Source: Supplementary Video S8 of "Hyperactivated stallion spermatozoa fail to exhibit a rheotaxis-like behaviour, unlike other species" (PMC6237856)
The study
The authors place stallion sperm in a microfluidic channel with a controlled flow of medium and test how flow velocity, medium viscosity and hyperactivation (a vigorous, high-amplitude, asymmetrical tail beat) affect rheotaxis (orienting and swimming against a flow) and wall tracking. Human and ram sperm are used for comparison.

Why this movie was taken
It belongs to the experiment comparing fresh and frozen-thawed sperm, with or without a hyperactivating drug. Here fresh stallion sperm were incubated for 15 min with 5 mM procaine to induce hyperactivation; the text cites this video for samples pre-loaded into the channel. Single view, transmitted light, no fluorescent marker. The printed arrow shows the flow direction, left to right. The stated flow velocity for this experiment is 20 µm/s, in TALP medium (0.9 cP). The channel is 800 µm wide and 20 µm deep. No clock or scale bar is printed; the frame interval is not stated.

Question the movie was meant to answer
How do procaine-treated fresh stallion sperm move and orient relative to the flow in the channel?

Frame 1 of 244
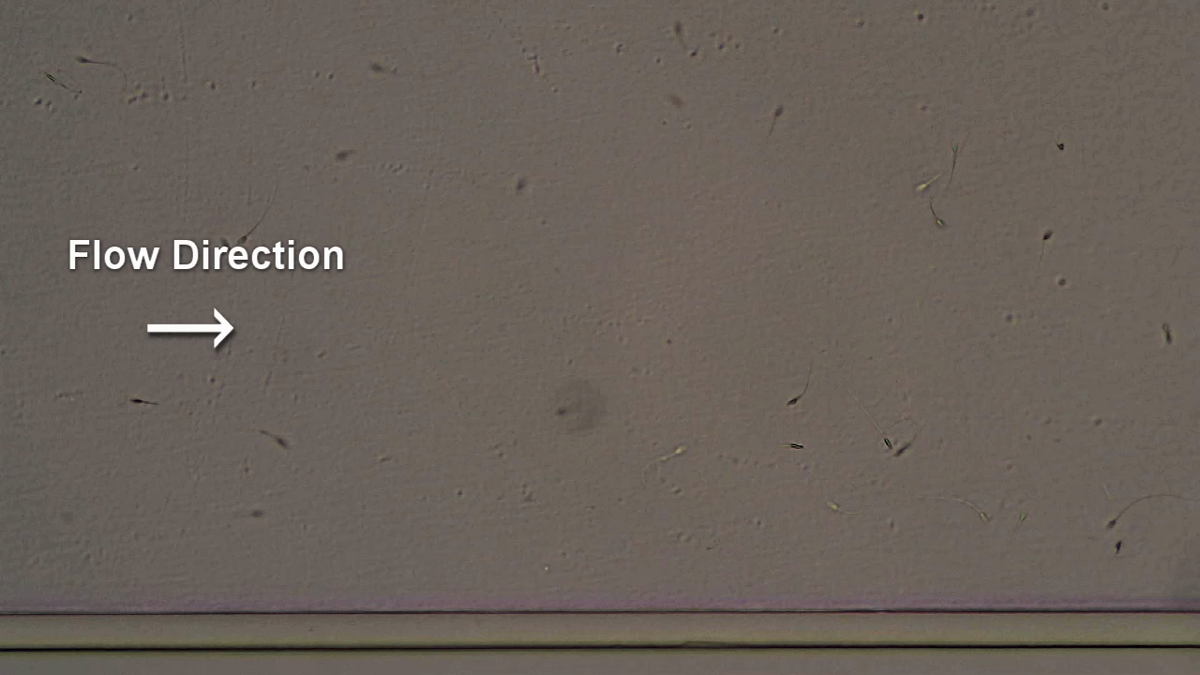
Each stallion sperm is a self-propelled cell: a flattened head carrying the DNA, a midpiece packed with mitochondria, and a long flagellum in which dynein motors slide microtubules to make the beat. Progressive sperm tend to swim along surfaces. In other work, rheotaxis is explained largely mechanically: near a wall the head sits in slower fluid while the flow sweeps the beating tail downstream, turning the cell to face upstream; in human sperm the beat itself does not change during that turn (PMC4804285). In this channel, only 20 µm deep, no cell can be more than about 10 µm from the floor or ceiling. Shear is strongest at those surfaces and falls away midway between them.

Procaine drives a high-amplitude, asymmetrical beat, in horse sperm by a route that is still debated. Such a beat bends the path into turns or circles, so the experiment asks whether these cells can still hold an upstream heading and track walls.

At the outset the sperm share no common orientation. Some heads point upstream with the tail trailing downstream, others point downstream, and several lie across the flow. A few tails are strongly curved, which would fit hyperactivation, but one frame cannot separate active bending from a passive pose. Sharp and blurred heads suggest cells at different depths, and no file of sperm lines the visible side wall. Swimming and drift cannot yet be judged.

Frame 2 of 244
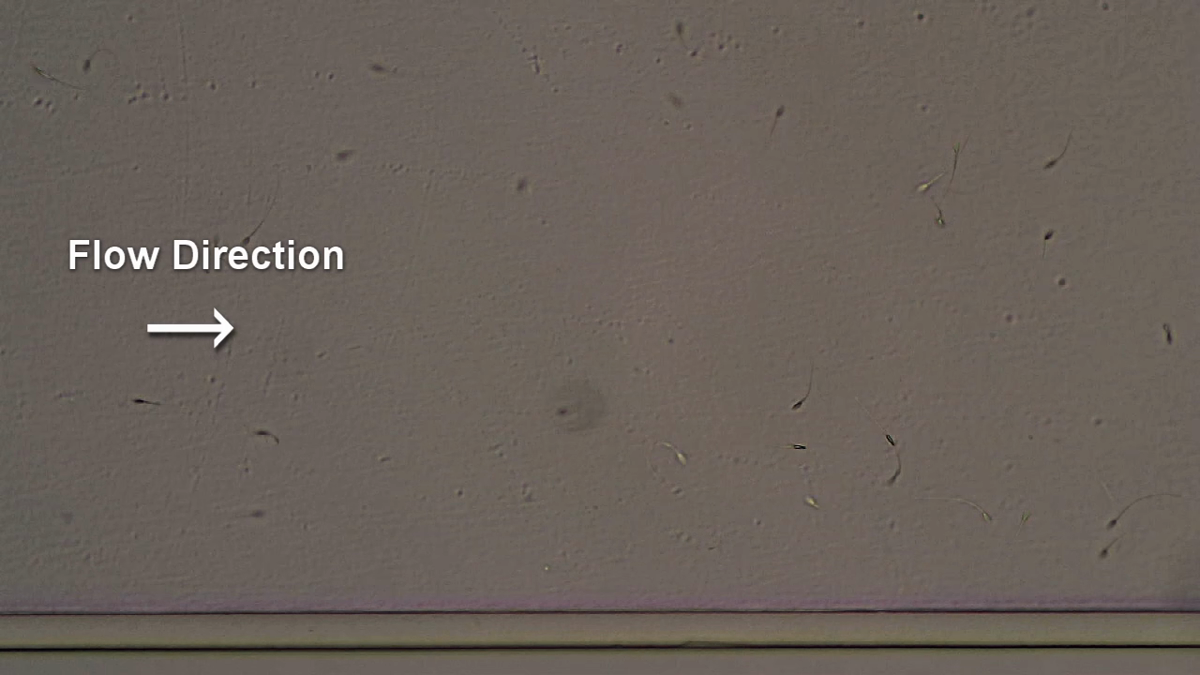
The sperm separate into cells whose flagella are driving them and cells that hold one pose. Near the lower middle of the field, one cell turns sharply with its head almost in place, its tail swinging round behind it. This fits a strongly asymmetrical beat that spends its power on turning, as procaine is expected to induce, but a cell caught on the surface could pivot the same way. Another cell, whose tail had been looped, moves about a head length or more across the flow toward the side wall, its tail now trailing.

A few others, including one near the turning cell and one far downstream, shift upstream by one to two head lengths, which passive drift cannot explain. It is too early to call this rheotaxis: headings remain mixed, and a single step this short may be only the side-to-side swing of the head within a beat.

Many cells keep the same pose, including some pointing downstream, and shift by no more than about a fifth of a head length. They show no beat and are probably immotile, but one short step cannot tell slow drift with the flow from attachment to the floor or ceiling.

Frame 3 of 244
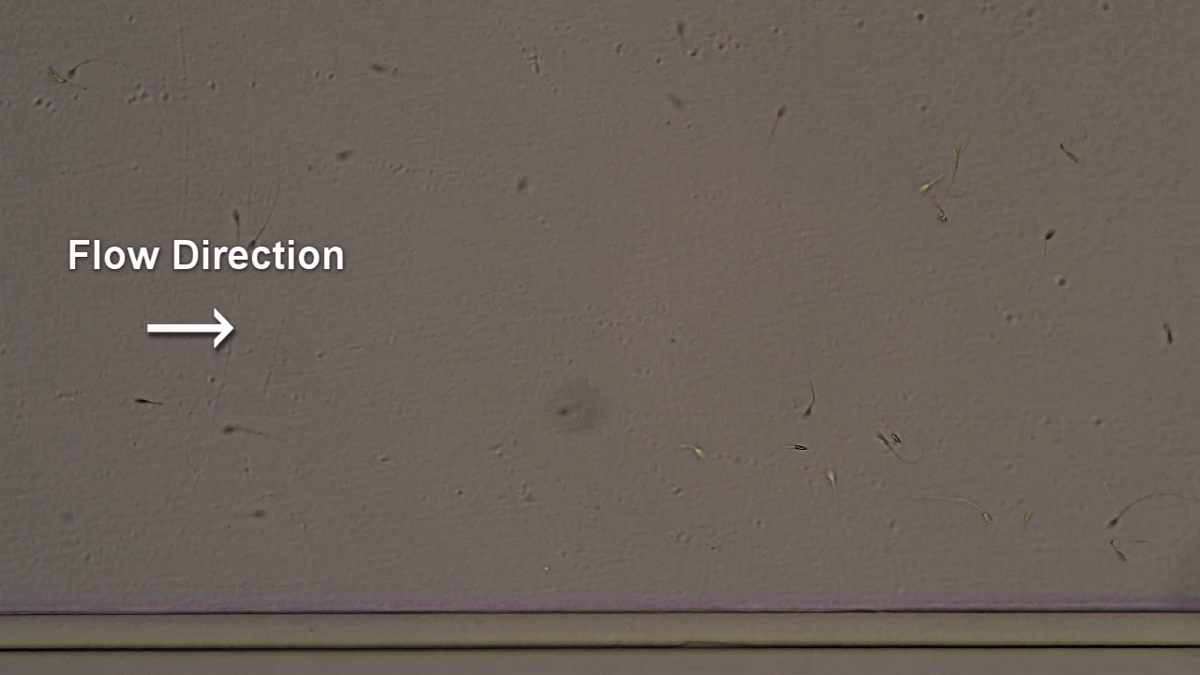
The motile sperm now split more clearly into cells that make headway against the flow and cells whose path bends away from it. Below the flow arrow, one cell unbends its hooked tail and advances upstream by roughly two to three head lengths, its flagellum trailing almost straight downstream. A second cell, at the far upstream edge, also gains ground with its tail arched behind it. Both fit rheotaxis, with propulsion beating the local flow, though a single step cannot show a held heading.

Others turn instead. Near the lower middle, the cell that had pointed toward the side wall now faces upstream and away from it, its tail still curved, and a neighbour swings from facing upstream to pointing away from the wall. Another cell, at upper right, flips from upstream-facing to downstream-facing. Such turns probably reflect the asymmetrical beat, since they are far larger than anything the flow does to the pose-keeping cells in the same step. Those cells continue to creep downstream by a small fraction of a head length with no change of pose, as immotile cells carried by the flow would.

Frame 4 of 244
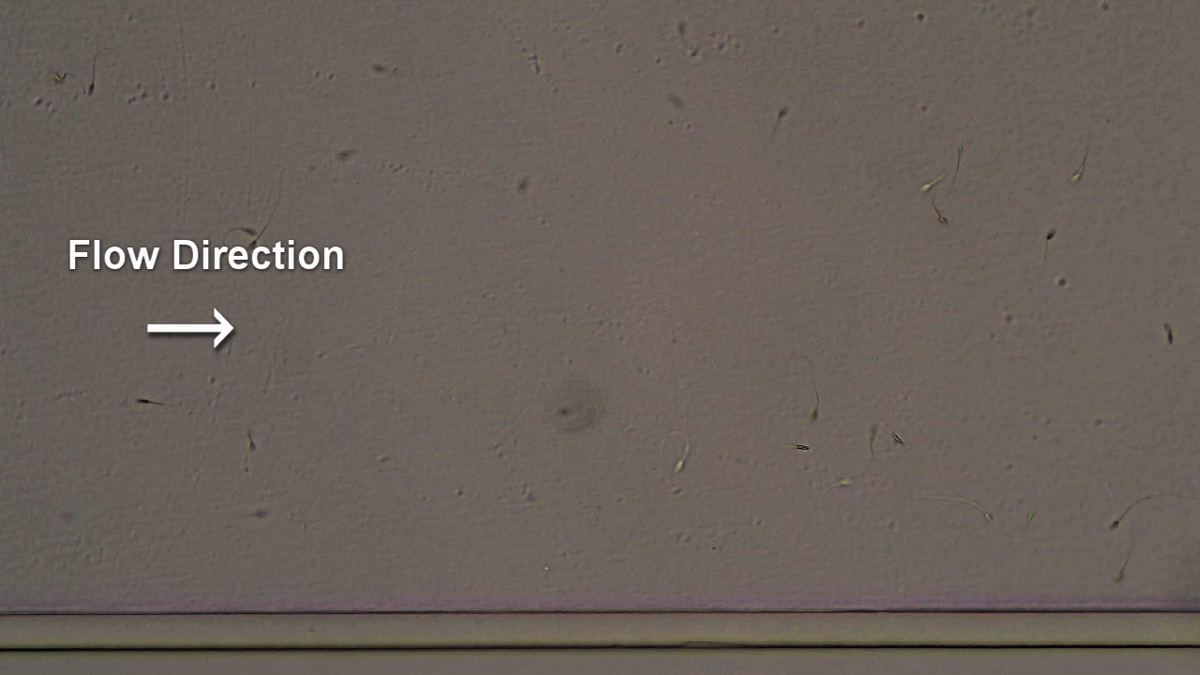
The sperm that looked rheotactic have not held their heading. The cell below the flow arrow now lies across the stream with its head toward the visible side wall, and it has lost part of its upstream gain. The cell at the far upstream edge has likewise swung crosswise and slipped downstream. The first cell's head moves back by well over a head length, about ten times the drift of a passive neighbour in the same step, so its own beat, and not the flow, has swung it round. The earlier advance looks like the upstream-going part of a turn.

Turning dominates among the other motile cells too. Near the lower middle, one swings from pointing away from the side wall to facing downstream, while another turns toward it, its tail hooked. Such large reorientations with little travel fit procaine's asymmetrical beat overriding the aligning effect of shear. At upper right, one sperm in a small cluster wags while staying beside its neighbours, suggesting a living cell held by contact with them. The pose-keeping cells have by now all crept downstream, sharp ones furthest and blurred ones least, so they are carried by the flow and not stuck.

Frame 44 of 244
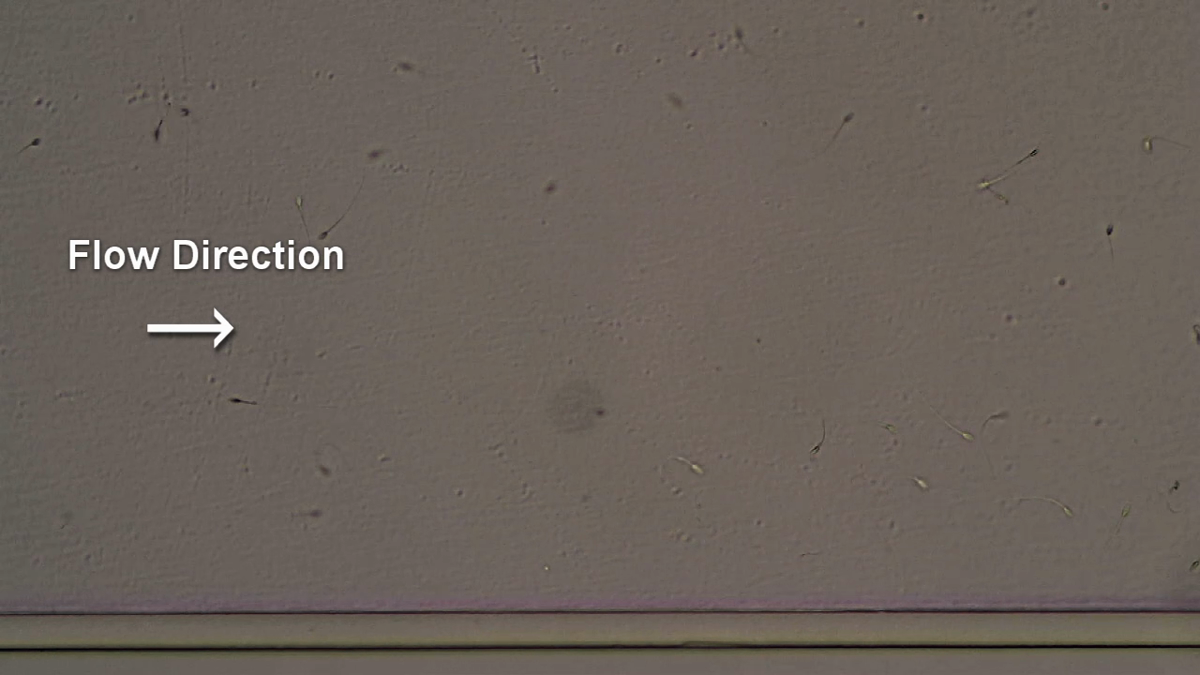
The flow is carrying most of these sperm downstream: cells that keep the same pose travel by different amounts while fixed surface marks stay put. Out-of-focus heads move least, about two head lengths, against nearly seven for the sharp cell below the arrow; the blurred cells probably lie in slower fluid near the floor or ceiling. The cell below the arrow faces upstream throughout, so that heading alone does not mean rheotaxis. The three sperm at upper right travel together and touch, one of them wagging, so they seem attached to one another.

The beating cells show two other behaviours near the lower middle. One passes a drifting neighbour, turns upstream and gains three to four head lengths between about frames 15 and 39 while that neighbour is carried the other way; it then turns toward the side wall and starts to lose the gain. Propulsion can therefore beat the local flow, but the path curves and the gain is not kept. A crescent-shaped cell swims repeated laps around a centre that does not move with the flow, so part of it is probably anchored.

No upstream-facing group or file along the side wall has formed.

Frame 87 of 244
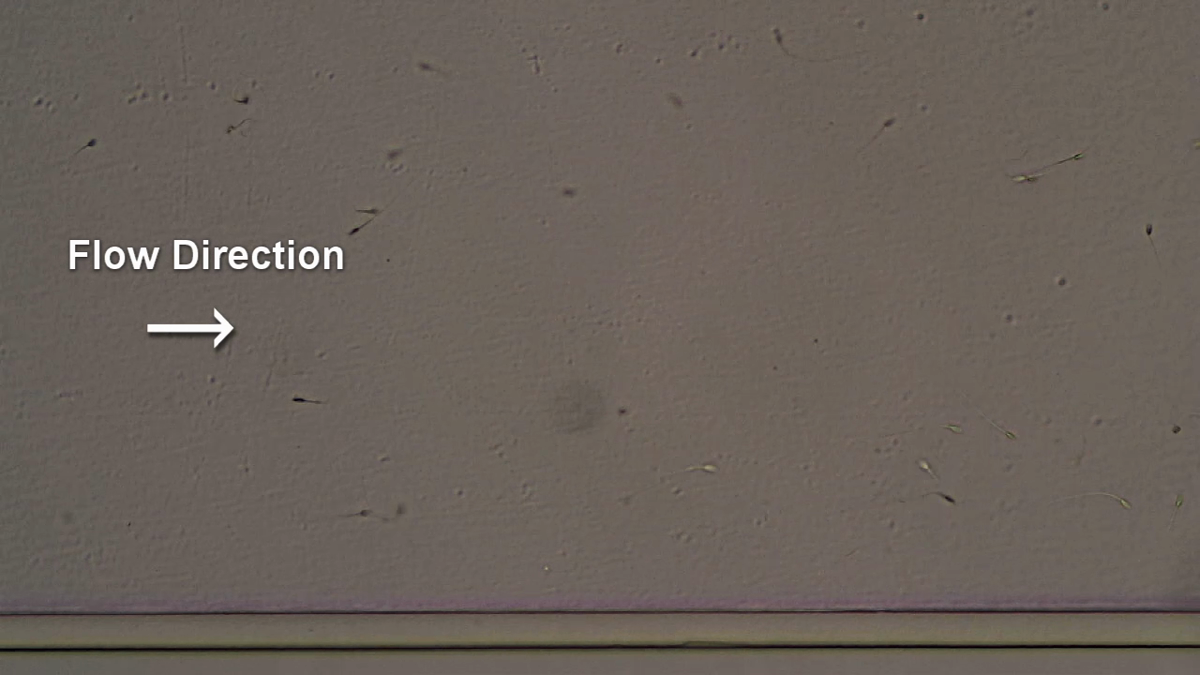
The stream has slackened: pose-keeping cells at all depths and a tailless speck now drift at only about 60% of their earlier speed. The flow still wins over passive cells. The upstream-facing cell below the arrow drifts at least as far as the speck in an unchanged pose, so its heading reflects no effective swimming. Blurred heads again lag, supporting slower fluid near a surface.

Several flagella remain active. The crescent-shaped cell in the lower middle completes about three more laps, all in the same direction, around a centre that stays put, so a persistently one-sided beat is turning a cell that is probably anchored. Near the downstream edge a freely moving cell turns continually, shifts several head lengths away from the side wall and loses no ground, while passive cells nearby are carried past; its thrust roughly balances the flow.

Other active cells are joined to passive ones. Beside the flow label, one sperm swings its head around a partner while the two drift together. Nearer the side wall, the cell that advanced in frame 3 has come into contact with a drifting blurred cell. Tethering may contribute to such turning along with an asymmetrical beat.

Headings remain mixed, and no file of cells follows the visible side wall. This fits hyperactivated beating weakening rheotaxis, though nothing in this movie isolates procaine as the cause.

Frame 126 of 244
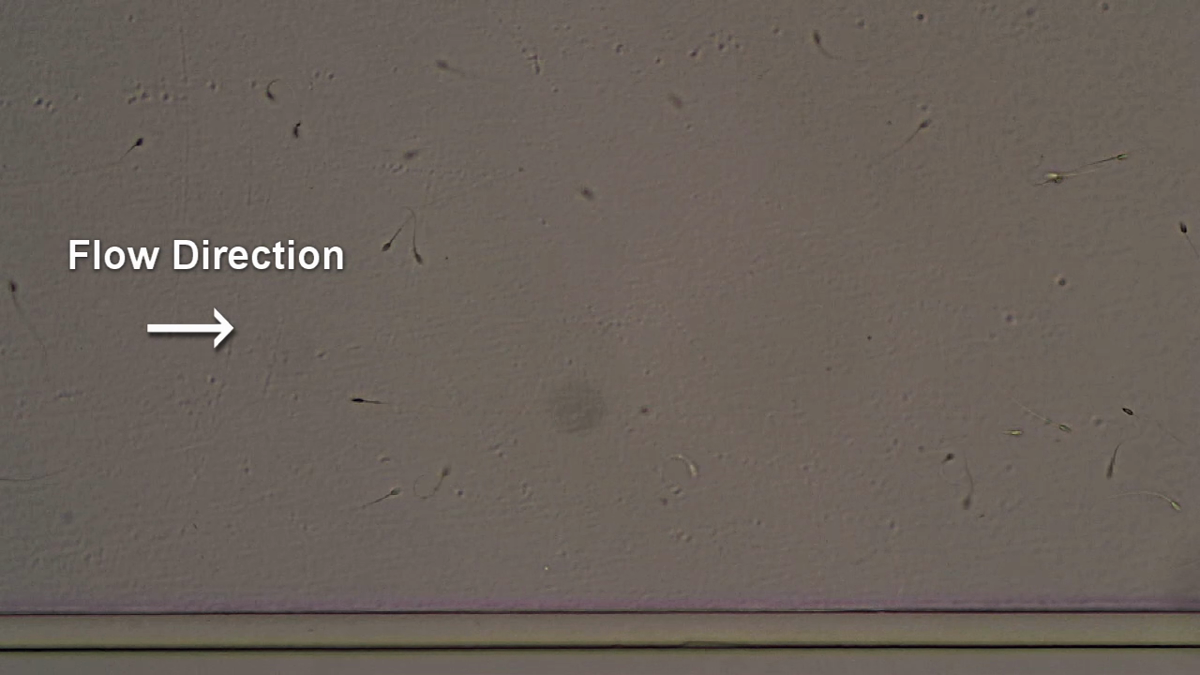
The flow still carries the passive sperm, while active flagella turn cells, hold them in place or, in one case, take a cell upstream. The upstream-facing cell below the arrow has again been carried down in the same pose, at least as far as the passive speck. Blurred cells travel roughly a third as far, and a new cell has drifted in from upstream lying across the flow.

The clearest swimmer is the cell near the downstream edge. It ends three to four head lengths upstream and slightly further from the side wall, passing another active cell on the way, while passive neighbours lose about three to four. It flips heading repeatedly, so this is a net gain from a turning path and not a held upstream course. The crescent-shaped cell in the lower middle completes about three more laps around its fixed centre, so its lack of drift is better explained by an anchor than by thrust matched to the flow.

At upper left, a sperm throws its tail from nearly straight to tightly hooked with little head travel, as a large asymmetrical bend would. Beside the label, the partners now form a V with their tails converging. One rotates only a little while the other swings round it, supporting attachment near the tails. The pair nearer the side wall stays in contact too. Neither shared upstream heading nor wall-following has appeared.

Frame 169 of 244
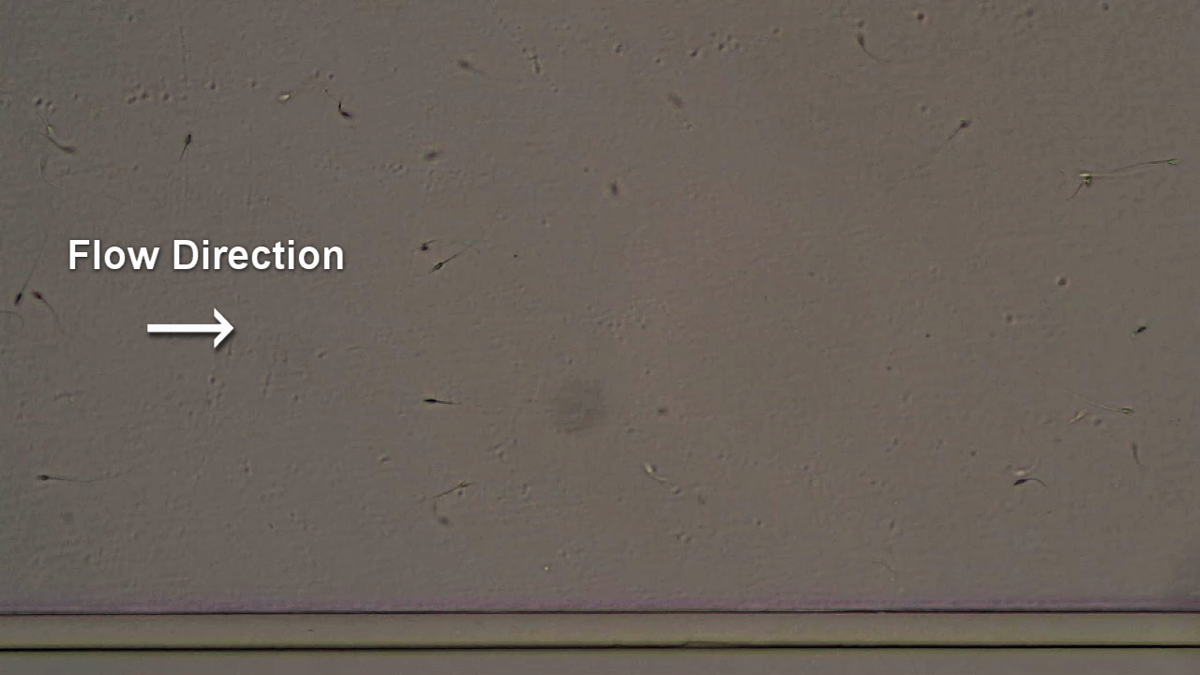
Passive sperm continue to lose ground, and new arrivals are no better aligned. One newcomer at the upstream edge, nearest the side wall, faces upstream with a straight tail, yet holds that pose while the flow carries it in, so its heading again shows no effective swimming. The cell below the arrow drifts at least as far as the passive speck; blurred cells cover about a third of that, and others fall between, as expected if speed rises with distance from floor and ceiling.

The crescent-shaped cell completes between three and four more laps around the same centre. The active cell near the downstream edge also keeps its place along the flow, losing less than a head length, while it shifts about six head lengths further from the side wall. It is free of any fixed point, so its beat must offset the flow, yet its heading keeps changing.

Beating cells stay paired with passive ones. Nearer the side wall, one flagellum still swings its cell round the partner it touches. Beside the label, one partner swings while the other turns only slightly. At the upstream edge, an active cell enters close beside a pose-keeping one, the two drifting in together. Above the arrow, a straight-tailed cell has rotated toward crosswise without obvious bending, probably turned by shear.

Activity produces turning and resistance to the flow rather than sustained upstream travel, with no wall-following file.

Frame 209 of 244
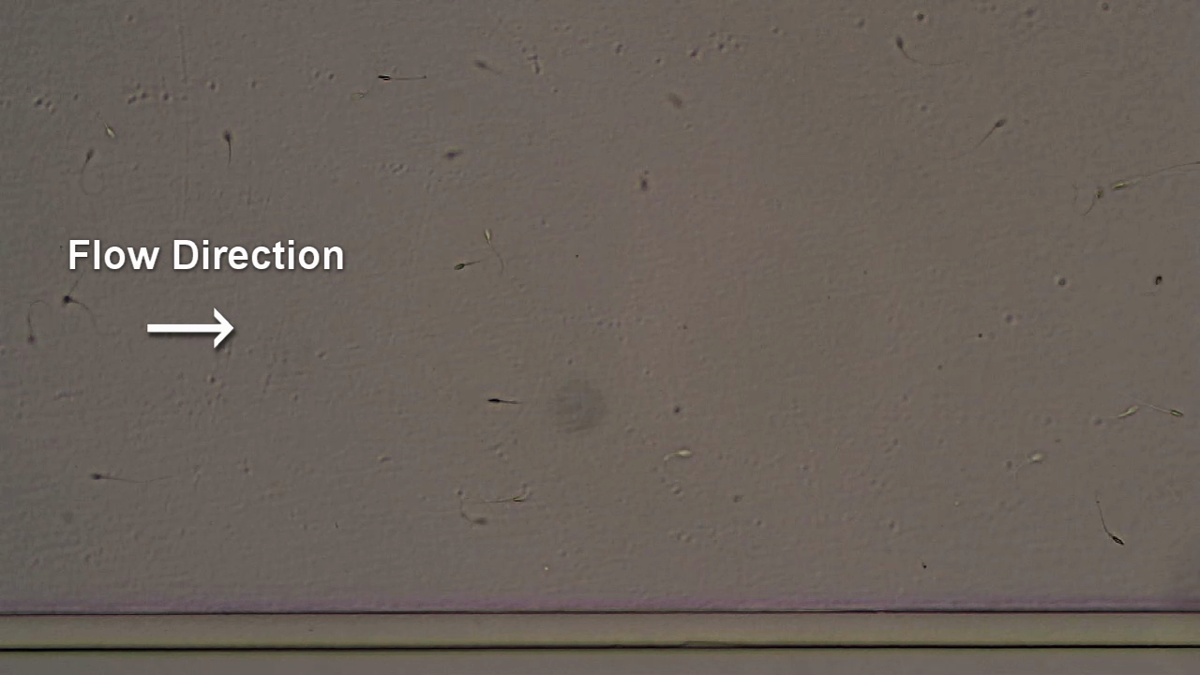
The flow keeps carrying the sperm downstream, and the flagella that still beat mainly turn them. The clearest case is at upper left: one cell with a strongly curved tail points in turn toward the side wall, upstream and away from the wall, its tail at times reaching the head of a pose-keeping sperm beside it. That partner drifts about as far as the passive speck, and the active cell stays within a cell length of it, so the two are probably attached and the beat spends its work on swinging round.

The crescent-shaped cell makes about three more laps around its unmoved centre. The active cell near the downstream edge slips about a head length downstream but shifts another three away from the side wall, so it still resists most of the flow. Above the label, two active cells that have travelled side by side keep changing heading, one straightening to face upstream, yet both end downstream.

Clusters both form and break. At the upstream edge, two heads have come together with their tails splayed, probably agglutinated, and a third, beating sperm moves along beside them. At upper right, the wagging sperm has come free of the cluster it had drifted with and falls behind. The partners beside the label and the pair nearer the side wall stay together. No shared upstream heading or wall-following has emerged.

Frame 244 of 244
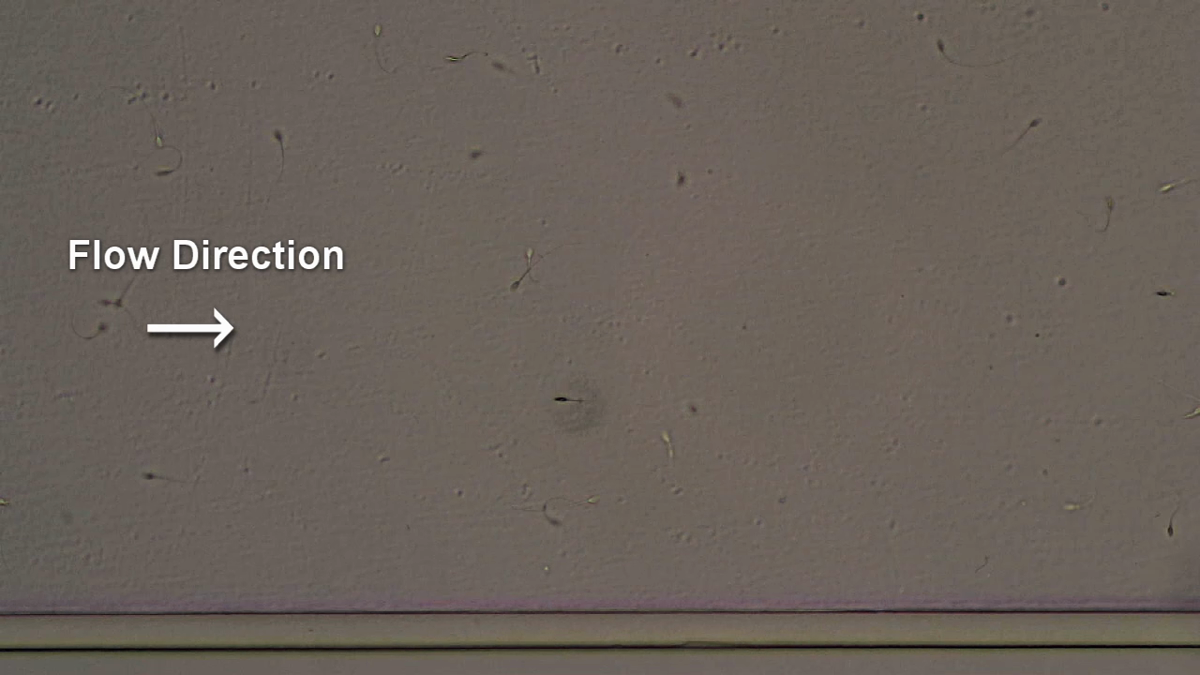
The sperm end the movie as they spent it: flagella that still beat turn their cells, and the flow sets most of the net travel. The upstream-facing cell below the arrow is again carried, pose unchanged, at least as far as the passive specks. The crescent-shaped cell makes nearly three more laps, still around the same centre, which over the whole movie has moved by less than half a head length while that passive cell was carried about thirty; it is almost certainly anchored. Above the label, the cell that had straightened gains a little, then bends its tail and slips back, losing as much ground as a speck, while its companion falls back only about a third as far. The active cell near the downstream edge gains about two head lengths upstream, then slips back.

Beside the label, one partner swings right around the other, which has itself rotated; their beat probably torques the joined pair. At the upstream edge, the third, beating sperm keeps swinging beside the agglutinated pair and travels with it, so it is probably attached.

No shared upstream heading or wall-following file ever formed. This fits procaine-driven asymmetrical beating preventing sustained rheotaxis, though immotile, clumped cells contribute and untreated sperm are not shown here.

